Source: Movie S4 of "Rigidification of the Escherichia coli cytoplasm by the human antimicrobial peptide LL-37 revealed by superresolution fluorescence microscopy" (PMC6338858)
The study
The authors use live-cell superresolution fluorescence microscopy and single-particle tracking to ask how the human cationic antimicrobial peptide LL-37 affects the cytoplasm of Escherichia coli. They follow DNA loci, ribosomes, the DNA-binding protein HU and the foreign protein Kaede.

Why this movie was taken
It is an example of the single-molecule recordings of Kaede, a photoconvertible fluorescent protein expressed from a plasmid (strain JCW96). Kaede is believed to be a tetramer of about 110 kDa; it does not bind DNA and has no biological function in E. coli. Recording begins 30 min after the onset of treatment with 4 µM LL-37 (the minimum inhibitory concentration). Left: phase contrast, showing the cells. Right: Kaede fluorescence in greyscale, in which bright spots are fluorescent Kaede molecules. Images are 2 ms apart; the printed clock runs from 0 to 198 ms over 100 frames (the caption says 2 s, which does not match). No scale bar is given. No untreated cells are shown for comparison.

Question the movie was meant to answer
How do individual Kaede molecules move inside E. coli cells that have been treated with LL-37?

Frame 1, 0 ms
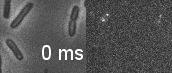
These *E. coli* cells are rods whose cytoplasm is crowded with polyanions: chromosomal DNA, RNA-rich ribosomes and many acidic proteins. Kaede has no binding partner or job there, so its motion reports how freely a medium-sized protein can move. In untreated *E. coli*, other work finds that proteins of this size diffuse at several µm²/s, enough to cover a few tenths of a micrometre between 2-ms images and explore much of a cell in under 200 ms. LL-37 is strongly cationic. If it has crossed both membranes by 30 min, it could bridge these polyanions and slow the Kaede, and the recording will test this.

The cells keep their rod shape and remain dark in phase contrast, so they have not burst or lost most of their dense contents, although the membranes may still be permeabilized. One cell is constricted at its middle, caught partway through division. Two Kaede spots lie within the long cell beside the upper edge, and fainter signal lies near the constriction of the dividing cell; the other cells show no clear signal, probably because few molecules are fluorescent at a time. The spots are compact, but one brief exposure cannot show whether they are immobile.

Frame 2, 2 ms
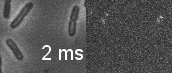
Kaede in the long cell hardly changes place over these 2 ms: both spots reappear close to their earlier positions, though dimmer. A freely diffusing protein of this size would typically move about a cell-width fraction, 0.2 µm or so, in that time, so the small displacement, especially of the spot nearer the upper end, hints at restricted movement. One step proves little, because some steps of a free molecule are also short.

In the dividing cell, Kaede near the constriction now gives two clearer spots. They lie slightly displaced from the faint signal seen before, but that signal was too weak to tell movement from localization error. The brightness changes probably reflect blinking, few photons per exposure, or slight movement in depth, rather than Kaede being made or lost. If LL-37 has linked the cytoplasm into a network, the same spots should keep returning to these places; free molecules should soon scatter along the cells.

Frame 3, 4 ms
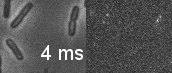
Kaede in the long cell is still held in place: the spot at mid-length is back at nearly the same position for the third image in a row. If these cells are about 1 µm wide, it has shifted by less than about 0.1 µm. A free protein of this size could by chance take one short step, but two in a row are much less likely, so restriction now looks more probable. The fainter second spot in this cell is too diffuse for its apparent shift toward the lower end to count as movement.

In the dividing cell, the two Kaede spots still flank the constriction, one on each side of it, but each has shifted by roughly 0.2 µm in each 2-ms step. That is about what a free protein of this size would do, and also little more than the positioning error of such dim spots, so these molecules cannot be called trapped. A cytoplasm cross-linked by LL-37, a stuck clump or attachment to damaged membrane could each explain the steady spot in the long cell. The cell outlines give no sign of bursting.

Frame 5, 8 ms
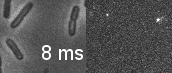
Kaede in the long cell stays confined over a longer stretch. The spot, which lies at mid-length, has now returned to essentially the same place in five successive images. A free protein diffusing at several µm²/s would typically wander about 0.4 µm in that time, so this evidence is stronger than any single short step.

Kaede at the constriction of the dividing cell gives weaker evidence: its bright spot creeps about 0.2 µm between 4 and 8 ms, taking cells as about 1 µm wide, which is short for a free molecule over 4 ms but not rare.

The signal at the constriction has also become much brighter since 4 ms, more than merging of the two earlier spots would give, so another subunit or molecule has probably switched on there. The long cell's spot brightens less, within its usual fluctuation. The second spot in the long cell is lost, and the one above the constriction fades into the bright signal. These could have blinked, bleached or moved, so confinement is well supported only for the long cell's particle. LL-37 cross-linking and local Kaede clumping both remain possible.

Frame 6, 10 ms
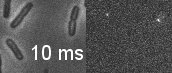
Kaede in the long cell remains confined at 10 ms: its particle is again at mid-length, in its sixth image with almost no displacement. Diffusing at several µm²/s, free Kaede would typically have wandered nearly half a micrometre over the full 10 ms.

Kaede in the dividing cell also lingers, its spot moving only about 0.1 µm in the last 2 ms, still at the constriction. Its peak is lower but the signal around the constriction totals almost as much as at 8 ms, so the fluorescence has spread slightly or shifted toward faint signal in the upper half rather than been lost. That could mean a second molecule nearby, or a molecule that is moving a little.

The long cell's particle fits a cytoplasm stiffened by LL-37, but a Kaede clump would look the same. For the dividing cell, staying within about 0.2 µm of the constriction for 6 ms is suggestive only: a free molecule sometimes does this, and a narrow waist could briefly hinder it.

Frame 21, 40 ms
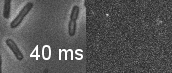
Kaede in the long cell remains pinned: at 40 ms its compact spot is still at mid-length, where it was at 10 ms, whereas a freely diffusing protein would typically have wandered more than half a micrometre. Probably it is held by a cytoplasm that LL-37 has cross-linked, within a stuck clump, or at the membrane.

Kaede in the dividing cell behaves differently, and moves about as a nearly free protein should. From 12 to 34 ms two spots are often visible together, one in each half, so at least two molecules are fluorescent. The lower one travels about 0.6 µm away from the constriction by 26 ms and returns by 38 ms, while the upper one moves out and back in its own half, all taking cells as about 1 µm wide. If each half holds the same molecule throughout, the displacements suit diffusion of several µm²/s. Between 38 and 40 ms the lower signal also becomes diffuse and shifts sideways by about 0.4 µm.

So the lingering at the constriction was brief. LL-37 may have affected the two cells, or individual Kaede molecules, unequally. All the cells keep their outlines.

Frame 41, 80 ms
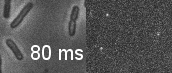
Kaede in the long cell is still held at mid-length, in the same place at 80 ms as at 40 ms. A second, brighter particle appears near this cell's lower pole at 50 ms, stays within about 0.1 µm until 56 ms, shifts about 0.3 µm toward mid-cell at 58 ms and is then gone. It was held for some milliseconds and then perhaps released, though bleaching or blinking ended the record.

The dividing cell again holds two molecules at once: one below the constriction until about 60 ms, and another near the lower pole from 42 ms. The polar one wanders over a few tenths of a micrometre and from 70 to 80 ms drifts about 0.2-0.3 µm toward the pole (assuming cells about 1 µm wide). These moves suit diffusion of one or two µm²/s, slower than expected but far from frozen, and the pole itself limits them.

A third cell, below the long one, gives faint Kaede signal near mid-length from about 66 ms, brightest at 80 ms. Its position changes by a few tenths of a micrometre from moment to moment, so this molecule too is mobile.

Mobility therefore differs between molecules, even within one cell. All outlines remain intact.

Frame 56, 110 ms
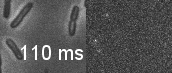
Kaede in the third cell now shows two behaviours side by side. A bright particle close to one pole, first clear at 98-100 ms, is held there: it stays within about 0.1 µm to 110 ms while flickering, although a free molecule could wander nearly half a micrometre in that time. A dimmer one about 1.5 µm away, near mid-length, is visible in several of the same images (98, 102-106 and 110 ms), so these are two particles rather than one that jumped. The dimmer signal continues the trace seen at 80 ms and shifts by a few tenths of a micrometre between images, as a mobile molecule would.

The long cell's Kaede is still fixed at mid-length after 110 ms, varying in brightness in place. The dividing cell loses its signal soon after 82-86 ms, probably through bleaching, blinking or movement out of focus.

A held particle and a moving one in the same cytoplasm argue against uniform stiffening of this cell. LL-37 could trap Kaede in patches, but in *E. coli* generally protein aggregates also settle at mid-cell and poles (PMC3636022), so stuck clumps remain possible.

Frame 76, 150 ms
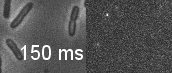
Kaede in the long cell is effectively locked in place: its spot is still at mid-length at 150 ms, and bright again. If this is one particle, its apparent displacements do not grow with time, so its diffusion is below about 0.01 µm²/s (taking cells as about 1 µm wide), several hundred-fold slower than expected for free Kaede. It has not gone dark in any image, which suggests several chromophores sharing the emission; either a single tetramer or a larger clump could supply them.

The third cell's polar particle also stays put until 120 ms, some 22 ms in all, and then goes dark. The other particle there is still separate, brightens at 118-124 ms, and wanders from near mid-length toward that pole, covering about 1 µm by 150 ms. It backtracks and covers tenths of a micrometre within a few milliseconds, which suits diffusion of a few µm²/s, although it is dim and several molecules could contribute. The dividing cell still shows no clear signal.

Such differences fit patchy trapping by LL-37, though a mixture of free Kaede and stuck clumps could also explain them.

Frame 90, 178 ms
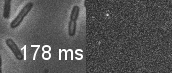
Kaede continues to show a mixture of mobilities. In the long cell it is still locked at mid-length at 178 ms. From about 152 to 172 ms its spot is stretched along the cell, and at 158 ms a second spot about 0.4-0.5 µm nearer the lower pole is resolved beside it. A second emitter has therefore lit up close by and lingered for some 20 ms, as if it too was restrained there, before going dark.

Kaede in the third cell is mobile: its dim signal starts near mid-length at 168 ms and by 178 ms lies about 0.7 µm nearer the upper pole (assuming cells about 1 µm wide), after moving the opposite way before 166 ms. A free protein could wander that far in 10 ms, although several blinking particles could mimic it.

The fourth cell, beside the long one, has given hazy, intermittent Kaede signal since the start, and now shows a weak spot at its lower pole from 174 to 178 ms. The pole and the short record limit what this says.

The dividing cell lights up briefly near its constriction at 162-166 ms, hardly moving, then is dark again by 178 ms.

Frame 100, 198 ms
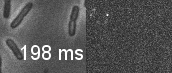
By the end of the record, held and moving Kaede still coexist. The long cell's mid-length particle has not moved after 198 ms, the only one followed throughout. A second particle near that cell's lower pole shows for two images, at 194 and 196 ms, in nearly the same place, then fades; that is too short to call it held.

In the fourth cell, Kaede near the lower pole brightens and stays put from 194 to 198 ms, nearly half a micrometre from the weak polar spot seen earlier. As it dims, faint signal about 1 µm up the cell is probably another emitter, though a fast step or noise is possible.

Kaede reappears in the dividing cell's upper half and stays within about 0.2-0.3 µm from 188 to 196 ms, so the earlier dark spell did not mean that all its Kaede had bleached; blinking or new photoconversion could restore it. The third cell's particle is last seen at 180 ms.

LL-37 cross-linking may explain the held particles, but without untreated cells Kaede clumping is as likely, and the mobile molecules argue against uniform freezing.

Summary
Kaede binds no known partner in *E. coli*, so its motion reports how easily a protein can move through a cytoplasm crowded with DNA and ribosomes. LL-37, which is strongly cationic, may link these polyanions after crossing the membranes; the movie shows neither peptide entry nor linking. The recording begins 30 min into treatment, so it shows an existing state rather than its onset.

One Kaede particle at mid-length in the long cell stays in place from 0 to 198 ms and is never dark. Others are held more briefly: near that cell's lower pole at 50-56 ms, and near a pole of the third cell at 98-120 ms. Other Kaede moves. In the dividing cell two molecules, one per half, travel up to about 0.6 µm and back between 12 and 38 ms, and later ones wander below the constriction and near the lower pole until about 82 ms. In the third cell a dim particle roams about 1 µm between mid-length and one pole from 66 to 180 ms, partly while the held polar particle shines beside it. All outlines stay intact.

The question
The movie answers this partly: after LL-37, Kaede shows both effectively immobile and clearly mobile particles. The long cell's particle is in the same place at 0, 8, 40, 150 and 198 ms; if it is one particle and cells are about 1 µm wide, its diffusion is below about 0.01 µm²/s. In untreated *E. coli*, proteins of comparable size diffuse at several µm²/s (PMC9374337). The mobile traces in the dividing and third cells suit roughly one to several µm²/s, so some are little slowed; these values are rough, because tracks are short and blinking neighbours can mimic movement. Without untreated cells, neither the immobile particles nor any slowing can be assigned to LL-37.

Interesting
1. The locked Kaede lies at mid-length, and the other held spots lie near poles. These are common sites of protein aggregates in *E. coli* (PMC3636022), so some may be clumps that existed before LL-37 arrived. Confidence: moderate for the positions, low for the cause. Test: image untreated cells, and label nucleoids and the aggregate marker IbpA.

2. The long cell's particle outlasts all others and varies in brightness without going dark, and at 152-172 ms a second emitter lights up 0.4-0.5 µm away. Several chromophores in one tetramer, or a clump, could explain the persistence; part of the flicker may be photon noise. Confidence: high for the persistence, low for its origin. Test: count bleaching steps and compare a monomeric photoconvertible protein.

3. A held and a moving particle share the third cell, and the dividing cell's early Kaede looks nearly free. This could be patchy trapping, or free Kaede plus stuck clumps. Cells may also differ in how far LL-37 has entered: at 4 µM in aerobic growth, about 60% had permeable outer membranes by 30 min, with the inner membrane following soon after, and nearly all cells were permeable by 1 h (PMC5509375). Confidence: moderate for the mixture, low for its cause. Test: track many molecules per cell together with a dye reporting permeabilization, at several doses and times.

